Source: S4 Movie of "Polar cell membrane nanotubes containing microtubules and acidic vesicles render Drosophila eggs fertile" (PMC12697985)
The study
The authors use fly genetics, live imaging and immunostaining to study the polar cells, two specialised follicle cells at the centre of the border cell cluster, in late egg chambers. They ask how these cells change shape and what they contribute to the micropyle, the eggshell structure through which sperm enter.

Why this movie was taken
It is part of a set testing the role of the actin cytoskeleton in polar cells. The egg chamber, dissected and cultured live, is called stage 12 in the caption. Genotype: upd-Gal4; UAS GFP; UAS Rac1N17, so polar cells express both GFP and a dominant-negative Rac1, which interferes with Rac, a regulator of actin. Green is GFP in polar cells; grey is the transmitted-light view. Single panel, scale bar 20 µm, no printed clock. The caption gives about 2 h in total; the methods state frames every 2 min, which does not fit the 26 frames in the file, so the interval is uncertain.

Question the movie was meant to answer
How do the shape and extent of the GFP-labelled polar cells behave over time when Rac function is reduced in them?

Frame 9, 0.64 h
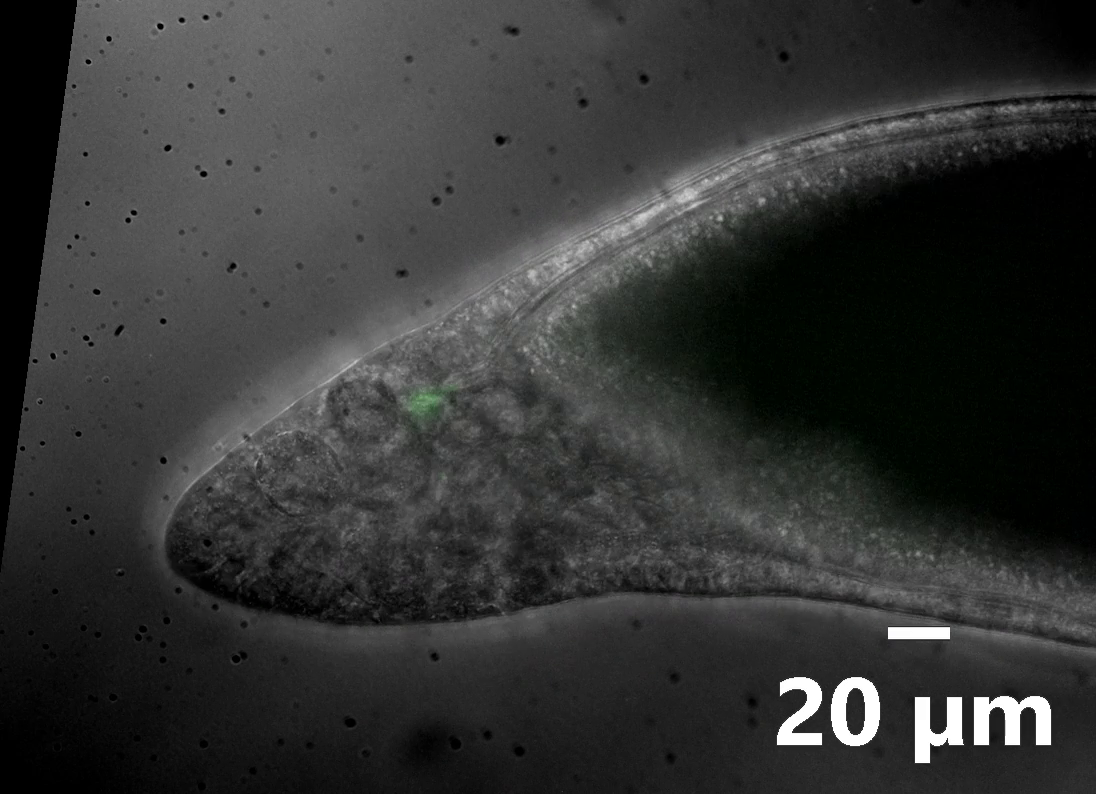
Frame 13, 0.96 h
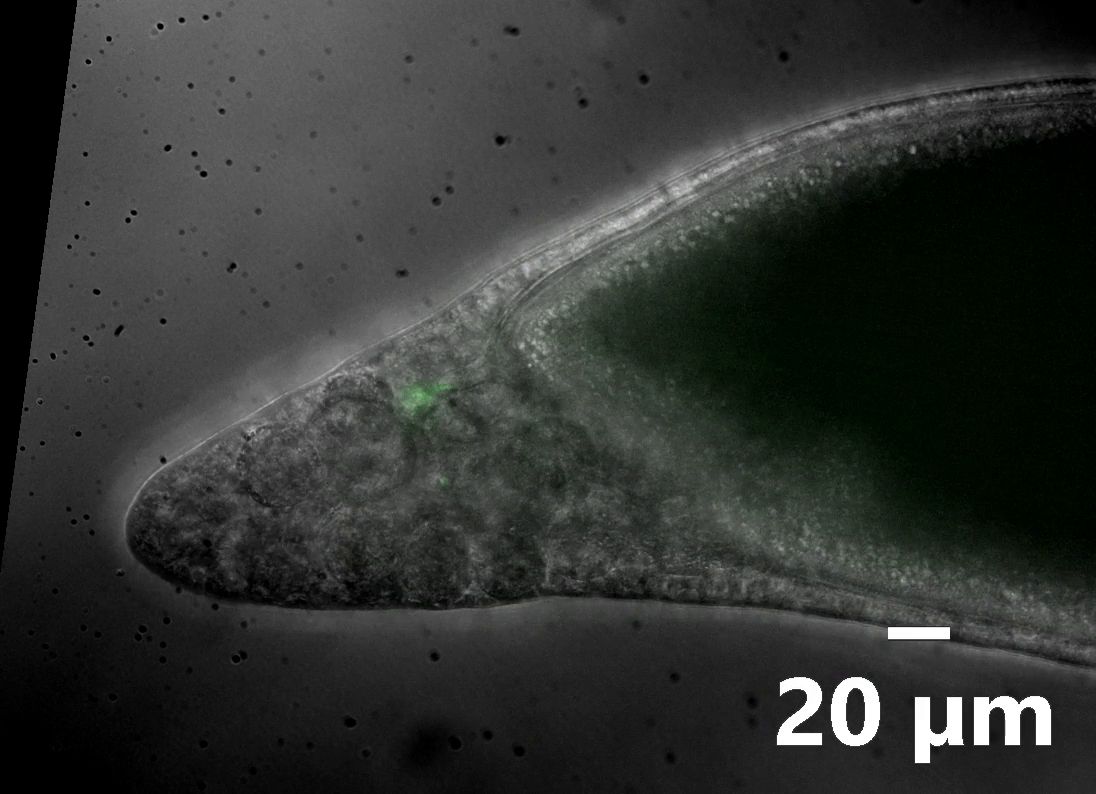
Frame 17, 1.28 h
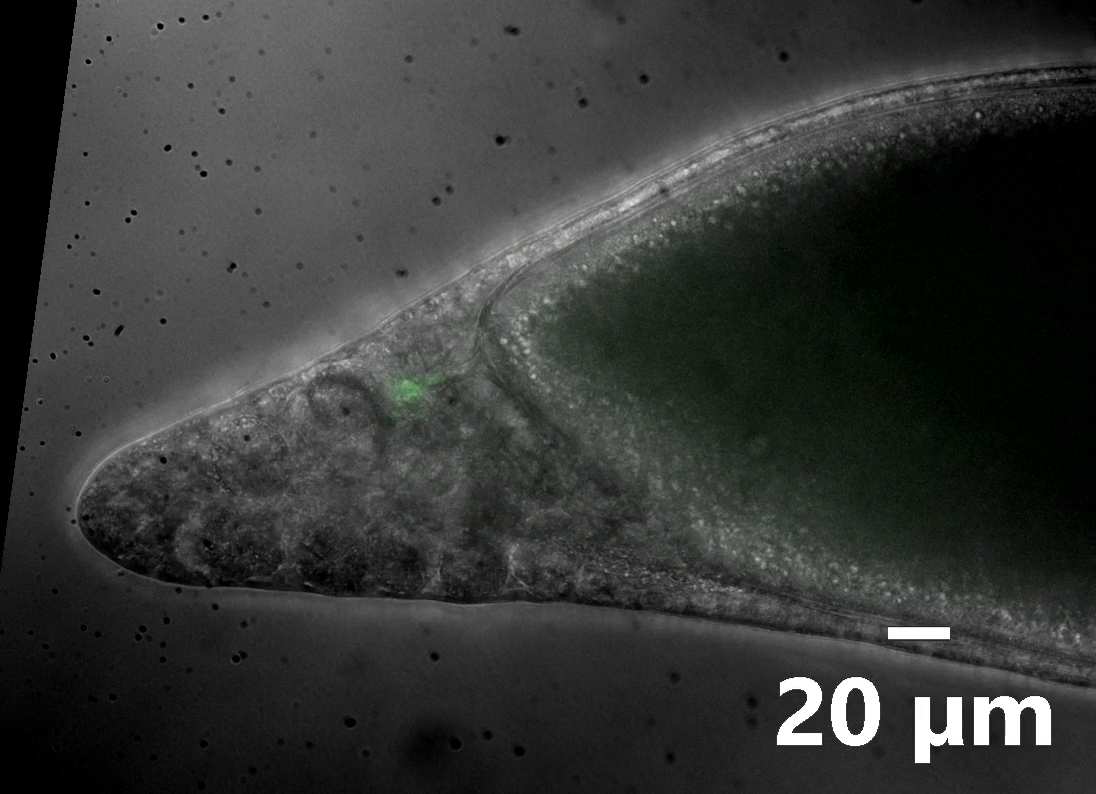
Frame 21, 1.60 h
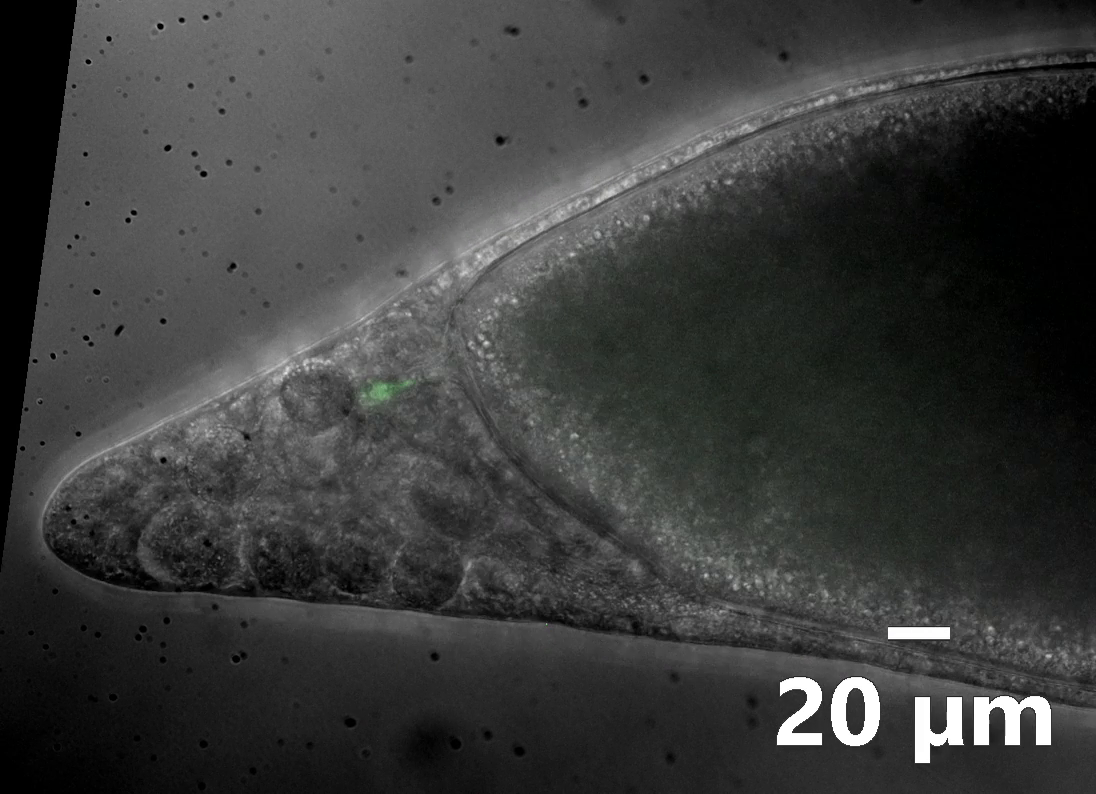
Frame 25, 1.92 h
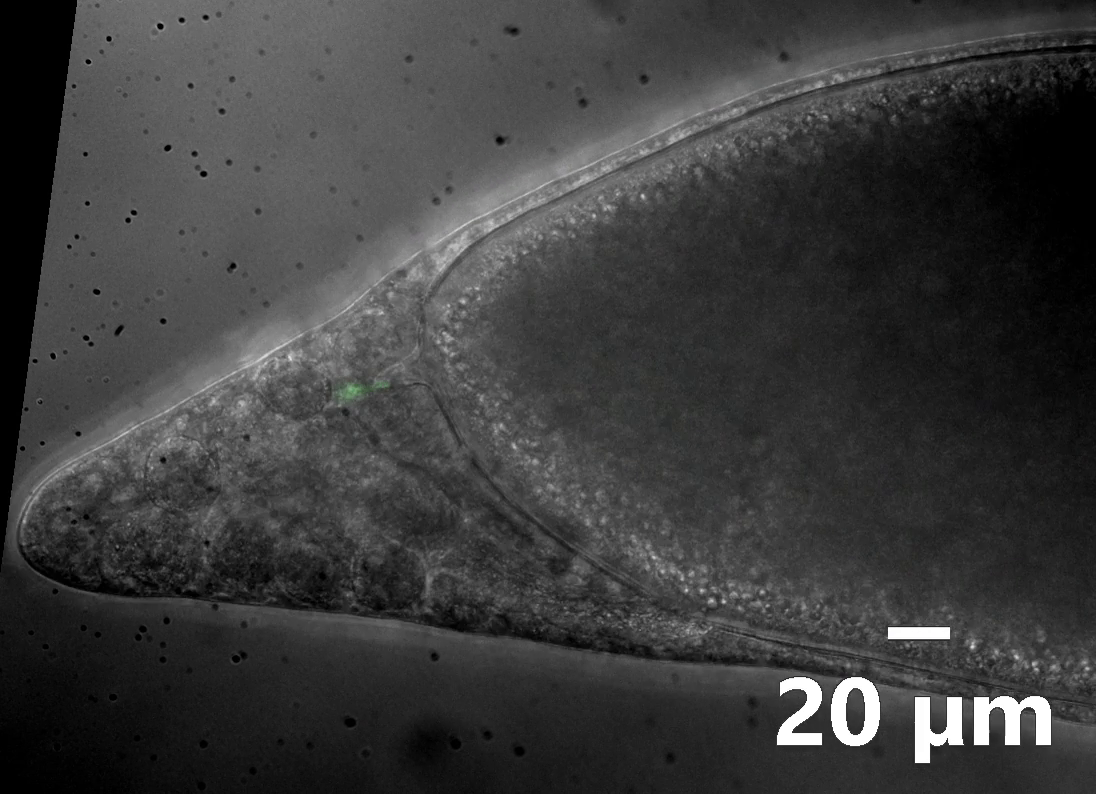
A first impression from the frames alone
Polar cells switch from lagging the tissue to moving in step with it at about 1.3 h. Frames: up to about 1.28 h the polar cells lag. Between 0.32 and 1.28 h the nurse cell tip advances about 40 µm and the GFP patch only about 10 µm. The tip-to-patch distance grows from roughly 75 µm at the start to about 108 µm. After that it stays near 107–110 µm to the end, while patch, oocyte front and tip each advance about 20–24 µm. The gap from patch centre to the oocyte's anterior face falls from roughly 30 µm at 0.96 h to about 22–25 µm and then holds. The boundary line between process and oocyte becomes visible at about the same time. Inference: the oocyte front may reach and engage the polar/border/centripetal cell group, so that from then on the swelling oocyte pushes or tows it as one block. A simple end to nurse compartment stretching could also remove the relative motion. The notes call this passive carriage but do not describe a change of regime.

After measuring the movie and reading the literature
Nurse cell end of egg chamber stops stretching
In four of four cultured fly egg chambers measured, the nurse cell end first stretched away from the polar cells and then stopped stretching, after which nurse cells, polar cells and oocyte front shifted forward at similar speeds; two of the four were controls without a Rac block.

Limits first. The cause cannot be tested on these single-plane movies: the posterior pole is outside the field and there is no cutting experiment. The locked gap between polar cells and oocyte was not confirmed (29, 25, 24, 26.5 µm by eye).

In a late egg chamber the nurse cells form a cone ahead of the oocyte, and the polar cells sit at its base. The first reader saw the polar cells lag, then keep pace with the tip from about 1.3 h. The pixels agree. Tip-to-GFP distance grows from 76 to 107 µm by frame 17, then stays at 108-110 µm. The patch speeds up from 0.8 to 2.3 µm per frame and the tip slows from 3.1 to 2.1. The change takes about five frames.

A second measure uses tissue texture between tip and polar cells and is blind to shared translation. Stretching falls from 2.5 to -1.2% per frame in this movie, 2.4 to -0.2 in control S3, 2.7 to -0.8 in S5 (rac2 RNAi) and 1.0 to 0.0 in control S10. So stretching ends in 4 of 4 chambers, with or without interference with Rac. The tip-to-GFP plateau itself is clear in three; in S10 the gap only slows. S2 and S6 do not show the tip.

Is it a polar cell event? Tissue above and below the polar cells in this movie changes speed too, and so do the walls well behind. A line already joined patch and oocyte boundary at frame 10, and the paper places neo-lamination after stage 10. The oocyte front accelerated about two frames before the polar cells here, as a push would predict, but that lead did not clearly repeat. The slight shortening in two chambers also fits a push on the whole compartment. Specific engagement is not supported.

One check went against my earlier account. Late wall speeds are nearly flat along the visible oocyte, so much of the polar cells' speed-up is shared forward shift. It may be oocyte lengthening beyond the field or plain sliding. I dropped the claim that stretching moves rearward. Sliding cannot, however, end the stretching.

The paper's Figs 3 and 4 and S3 and S5 Figs report protrusion length only. The nearest work I opened describes oocyte lengthening with follicle cell spreading at stages 10B-12 (PMC11001887). What remains is a modest new case, useful when measuring polar cell movement.

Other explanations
(1) Oocyte front engages or pushes the polar/border/centripetal group. For: in main the front accelerates at step 14-15, GFP at 16-17; strain turns negative in main and S5, as a push from behind would give. Against: the lead is absent in S3 and about one frame in S5; a line joins patch to oocyte boundary by frame 10; the paper states neo-lamination after stage 10; neighbouring tissue switches too. Specific engagement about 0.1; a general push by the oocyte on the whole nurse compartment stays open. (2) Whole-chamber sliding. Came out stronger than I first wrote: late wall speeds are nearly flat from x=640 to 1020, so sliding could supply most of the GFP speed-up. It cannot remove strain. As full explanation about 0.05; as a contributor about 0.5. (3) Focus or z change: S3 refocuses at frame 18 (difference 26.6), S5 wanders, but S3 GFP speeds up from about frame 12 and main has no jump; about 0.05. (4) Culture timing: gap breaks at 19.5, 18.5, 21 in main, S3, S5 and 14 in S10. No correlated intensity changes (r -0.26 to 0.10), which does not exclude a time-since-dissection effect; about 0.05 as sole cause.

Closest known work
PMC11001887 (opened in part): in stage 10B-12 chambers follicle cells spread from posterior to anterior while the oocyte grows and lengthens along the same axis, over about 1-2 h; nurse cell dumping drives this and Rac1 inhibition in follicle cells slows it. Same: late oocyte elongation and anterior-directed spreading, a ready background for the forward shift. Different: the passages read do not measure nurse compartment strain, polar cells, or an end of stretching; stages may be earlier. PMC12697985 (source, opened in part): same movies, protrusion length only. Abstracts only, not opened: PMC10112906 (centripetal migration timeline), PMC7703951 (nurse cell pressure gradient), PMC8228772 (nurse cell removal). What is left as new: the timed end of nurse compartment stretching and the polar cells following local tissue.

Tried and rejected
Automatic tip detection failed, so tips were read by eye (worse in S5 and S10). First velocity maps locked on fixed dust near the tip (zeros in frames 1-9); a check still mixes background into the foremost columns; a check samples only inside the compartment. A check returned nothing and was rerun as 29. Rearward shift of stretching was rejected after a check. Common session by intensity: not supported. Yolk velocities at the right of S3 and S5 are unreliable (saturation). S5 has a jump at frame 20; its late phase was measured after it. A general lead of the oocyte front was not repeated.

